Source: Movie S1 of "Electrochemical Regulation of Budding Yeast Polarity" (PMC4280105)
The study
The authors apply external electric fields to budding yeast (Saccharomyces cerevisiae) in microfluidic channels, and use mutants and other tools to test whether and how electrical signals influence where cells polarize, during budding and during growth of mating projections.

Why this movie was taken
It belongs to the basic description of budding cells in a field. The cells are haploid rsr1Δ, a bud site selection mutant that without a field places buds in random directions. No mating pheromone is mentioned for this movie. Single panel, transmitted light (the matching figure is described as phase contrast), no fluorescent marker. Cells are held in medium with 1% low-melting agarose. The arrow marked E gives the field direction, left to right; + (left) is the anode side and - (right) the cathode side. The corresponding experiments used 50 V/cm; the strength is not printed on the movie. The clock (apparently hours:minutes:seconds) runs from 0 to about 3 h 2 min; the file has about 9 distinct images. No scale bar.

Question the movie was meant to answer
Does an applied electric field affect where new buds form on rsr1Δ cells, and if so, how are they placed relative to the field?

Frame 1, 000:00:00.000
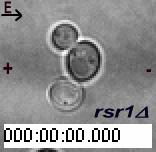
A budding yeast cell divides by building one bud per cycle, so it must first choose a single site on its cortex. From other work, the GTPase Cdc42 gathers there in late G1, and actin cables and septins then direct secretion and wall growth into the bud. Rsr1 normally ties this choice to landmarks left by earlier divisions, by recruiting the Cdc42 activator Cdc24. In these rsr1Δ cells that link is missing, but Cdc42 can still cluster through its own positive feedback, at an unpredictable place. That makes the site open to weak outside cues. A field should shift the membrane potential oppositely on the anode- and cathode-facing sides and may drag charged membrane proteins, so the test is whether either effect biases the site.

At time zero, a large cell with a probable vacuole, the smooth area inside it, touches a smaller round cell on its anode-facing shoulder. The pair is probably a mother with a large bud or a just-separated daughter; phase contrast cannot show whether cytokinesis is complete. That site was probably chosen before recording, so it says little about the field. The third cell is pale with weak contrast, perhaps dead or out of focus. No small new bud is visible yet.

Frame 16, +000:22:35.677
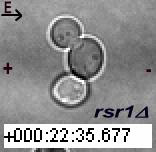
The smaller cell is still enlarging while its large partner stays about the same size, as expected if the pair is a mother with a growing bud. From other work, a budded mother sends most secretion and new wall through the neck, and late bud growth spreads over the whole bud surface, so it rounds up rather than lengthening at a tip. Here the smaller cell gains roughly a tenth in diameter and stays round. A daughter that had just separated would also grow in G1, so cytokinesis remains unresolved; the pale patch at the junction could be the nucleus or a vacuole near the neck, but phase contrast cannot tell.

No new bud has appeared, so the field's effect on site choice is still untested; the cells are probably finishing the current cycle. The third cell now has a sharp outline with reversed contrast, mostly a focus change, so its earlier paleness is weak evidence of death.

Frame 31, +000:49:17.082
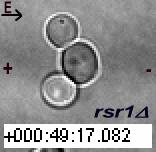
The pair has now finished dividing: a continuous bright boundary runs between the two cells where their interiors looked joined through a pale, open junction 27 minutes ago. This supports the mother-and-large-bud reading and makes an already separated daughter at that time unlikely. The pale patch there may have been a nucleus or vacuole near the neck. From other work, mitotic exit lets the actomyosin ring contract while chitin and glucan septa are built, and daughter-made enzymes then digest the septum. The cells still touch, so the frames show a complete boundary but not how far wall digestion has gone.

The daughter is again slightly larger and remains round, while the mother has changed little. Both cells are probably in G1, when Cdc42 must cluster anew, this time with the field present. Neither shows a bud yet, so placement remains untested. The third cell has neither grown nor budded.

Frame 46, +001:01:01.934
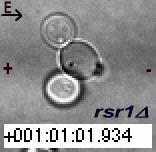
The mother has probably begun a new bud on its cathode-facing side. Its round outline now bulges within about 25 degrees of the field axis, with a dark body at the tip where the wall was smooth 12 minutes ago. The dark body may be the small bud or its dense cytoplasm. Cdc42 has probably clustered here, with actin cables sending secretory vesicles to this patch and a septin ring marking the future neck. A focus shift could exaggerate the bulge, so later enlargement must confirm it.

The site lies roughly opposite the previous division site. Haploids with Rsr1 usually bud beside that site, so this fits the loss of landmark control. It also fits a cathodal bias, but one bud could face this way by chance, and the neighbours occupy much of the mother's anode-facing surface.

The daughter has no visible bud; daughters typically spend longer in G1, growing before Start. The third cell has not budded.

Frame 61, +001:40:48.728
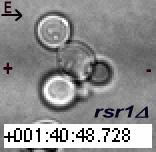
The mother's bud is now certain: over 40 minutes the dark-tipped bulge has become a round bud a little over half her diameter, still joined to her cathode-facing side. Its roundness suggests that secretion has spread over the bud surface; from other work, mitotic cyclin-Cdk1 drives this switch from tip to isotropic growth. She keeps roughly her former size, as expected if new wall goes mainly to the bud.

The third cell has also budded, so the early suspicion that it was dead was wrong. Its small outgrowth, about a third of its diameter, lies within roughly 10 degrees of the field axis, again toward the cathode. Its anode-facing surface was free, so crowding alone does not explain this choice, although contact with the mother might. Cdc42 therefore probably clustered on the cathodal side in both cells, but two buds remain a small sample. The daughter still shows no clear bud, probably because it is still in G1.

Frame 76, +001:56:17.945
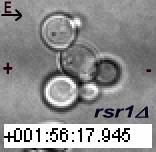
The daughter has probably now left G1 and begun her first bud. A small, bright knob projects from her cathode-facing side, where her wall was smooth 15 minutes ago, about 30 degrees off the field axis. The division boundary appeared between 23 and 49 minutes, so she took somewhere between 52 and 94 minutes to bud, against at most about 38 for her mother. That order fits the longer G1 of daughters. From other work, most are born smaller and must grow before Start, and the daughter-specific factors Ace2 and Ash1 lower the G1 cyclin Cln3 (PMC2756959); whether growth also dilutes the inhibitor Whi5 is disputed (PMC9284753). The site is roughly a quarter turn from her junction with the mother, whereas haploids with Rsr1 usually bud beside it. Her anode-facing wall was open, so crowding does not easily explain the choice. The knob must enlarge to rule out debris.

The third cell's outgrowth is now clearly a bud with a narrow neck, about half its parent's diameter, and the mother's bud is also larger. If the knob is a bud, all three cells have chosen cathode-facing sites, which strengthens the case for bias, though the sample is still small.

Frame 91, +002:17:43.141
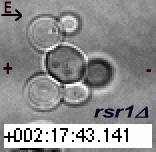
The daughter has now clearly begun her first budding cycle. In 21 minutes the knob has become a round bud a little over half her diameter, ruling out debris. Growth this fast fits Cdc42-guided actin cables concentrating secretion in the bud. The third cell's bud has grown to roughly three-quarters of its parent's width and stays joined at a visible neck, while both parents change little. The mother's bud has grown little, if at all. It may be nearing division, but the focus change across that junction hides whether a septum has formed.

All three cells have therefore budded toward the cathode, within about 30 degrees of the field axis. Independent random choices in the image plane would do this about once in 200 trials, but that limit is set by these same buds; merely facing the cathode half would happen once in eight, and touching cells may not be independent. Field-induced polarity is the likeliest explanation. The cathode-facing membrane, which a field depolarizes, might favour Cdc42 clustering, or charged membrane proteins might be dragged; nothing here reports voltage or Cdc42. Depolarization alone is not a sufficient rule, because in companion movies of this study wild-type cells given pheromone project toward the anode.

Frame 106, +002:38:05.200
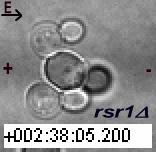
The three budded cells are now at different stages of their cycles, and only the daughter's bud is clearly still enlarging. Over 20 minutes it widens by roughly 15%, to about two-thirds of her diameter, and stays round, as expected once secretion has spread over the whole bud surface.

The mother's bud has stopped growing and the third cell's has nearly stopped. A dark edge now runs across the third cell's junction, where a pale channel lay between two dark neck corners. That fits septum formation and division, as does the more complete edge on the mother-facing side of her bud, but focus also affects both junctions.

No further bud is certain, but there are two candidates on the mother. Her bright rim, which reached almost to her bud 20 minutes ago, now breaks off about 20 degrees earlier, leaving a grey gap on her cathode-facing shoulder beside the bud. A new bud starting there could interrupt the rim, as could a focus change. A dark patch inside her, next to the bud, is also more prominent; it could be a bud seen from above, a vacuole or dense cytoplasm. The evidence for bias therefore remains three cathodal buds. A second choice by the mother would test whether the field redirects each new cycle.

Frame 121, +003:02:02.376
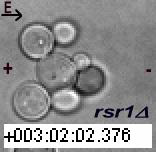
The mother has most likely begun another cycle and again built her bud toward the cathode. A small bud, a little under half her diameter, now projects from her cathode-facing shoulder, about 20 degrees off the field axis and beside her first bud. It stands where her rim had broken 24 minutes ago, so it may have begun by then; the dark patch lay elsewhere and was probably not this bud. It also touches the first bud, and parentage matters, because on the first bud this site would face slightly toward the anode. The notch at the mother's edge, the earlier gap in her rim and her short G1 favour her. The first bud now has a closed edge facing her, supporting division before this re-budding.

Without Rsr1, landmarks do not readily explain budding beside the previous site; probably Cdc42 clustered again under the field's bias. The daughter's and third cell's buds have barely grown, and their parents' outlines look closed at the junctions, consistent with late division, though focus has shifted.

Three choices thus clearly favour the cathode, and a fourth probably does, which would make two successive ones by one cell. The mechanism, and the sites they would choose without a field, are not shown here.

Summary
Yeast choose one cortical site per cycle. From other work, Cdc42 clusters there and directs secretion into the bud. Without Rsr1, Cdc42 is uncoupled from landmarks left by earlier divisions, leaving its position open to weak cues. At 0 min a mother carried a large bud, probably placed before recording, and by 49 min a boundary separated it as a daughter. The mother probably began a cathode-facing bud by 1 h 1 min, confirmed by 1 h 41 min, when the third cell also had a cathode-facing bud. The daughter's bud probably appeared at 1 h 56 min and was clear at 2 h 17 min, also facing the cathode. These buds enlarged mainly while their parents stayed nearly constant in size, as expected if new wall goes to the bud. By 3 h 2 min the mother's first bud had probably divided from her, and she had most likely budded again toward the cathode, beside it; a gap in her rim at that place at 2 h 38 min may be the start.

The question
The movie answers partly. Three buds begun during recording, one on each of three cells, lay on the cathode-facing side within about 30 degrees of the field axis, and a fourth did too if the mother is its parent. If her first bud were the parent, that site would face slightly toward the anode. The clearest frames are 1 h 41 min (mother and third cell), 2 h 17 min (daughter) and 3 h 2 min (probable second bud of the mother). Three random choices would all fall within 30 degrees about once in 200 trials, but that limit was set by the buds themselves; simply facing the cathode half would happen once in eight. The field therefore probably biases site choice toward the cathode. The cells form one touching cluster and may not be independent, neighbours blocked some sites, and no field-free or reversed-field control is shown. The mechanism is not tested. In companion movies of this study, pheromone-treated wild-type cells project toward the anode and trk1Δ cells toward the cathode, so field direction alone does not fix which pole wins.

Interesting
The mother's probable second bud formed beside her first. The field could have reset polarity near the same pole, or some Rsr1-independent memory or crowding could have acted. Confidence is moderate. Reversing the field after division, while imaging Cdc42 and septins, would separate these.

The daughter budded after her mother. The boundary appeared between 23 and 49 min, so the mother took at most about 38 minutes to show a bud and the daughter between 52 and 94. The usual mother–daughter G1 difference probably persists in the field. I am fairly confident of the order but not of the durations, given the wide frame spacing. Whi5 localization, Cln3 level and cell size, with and without a field, would test it.

The third cell's bud looks oval, longer along the field axis by roughly 20 to 40% from 2 h 17 min to 3 h 2 min, while the other first buds are rounder. Prolonged tip growth, the field itself or compression by the mother could explain this. Confidence is low. Measuring bud shape in isolated cells, with markers for secretion and Cdc42, would distinguish them.

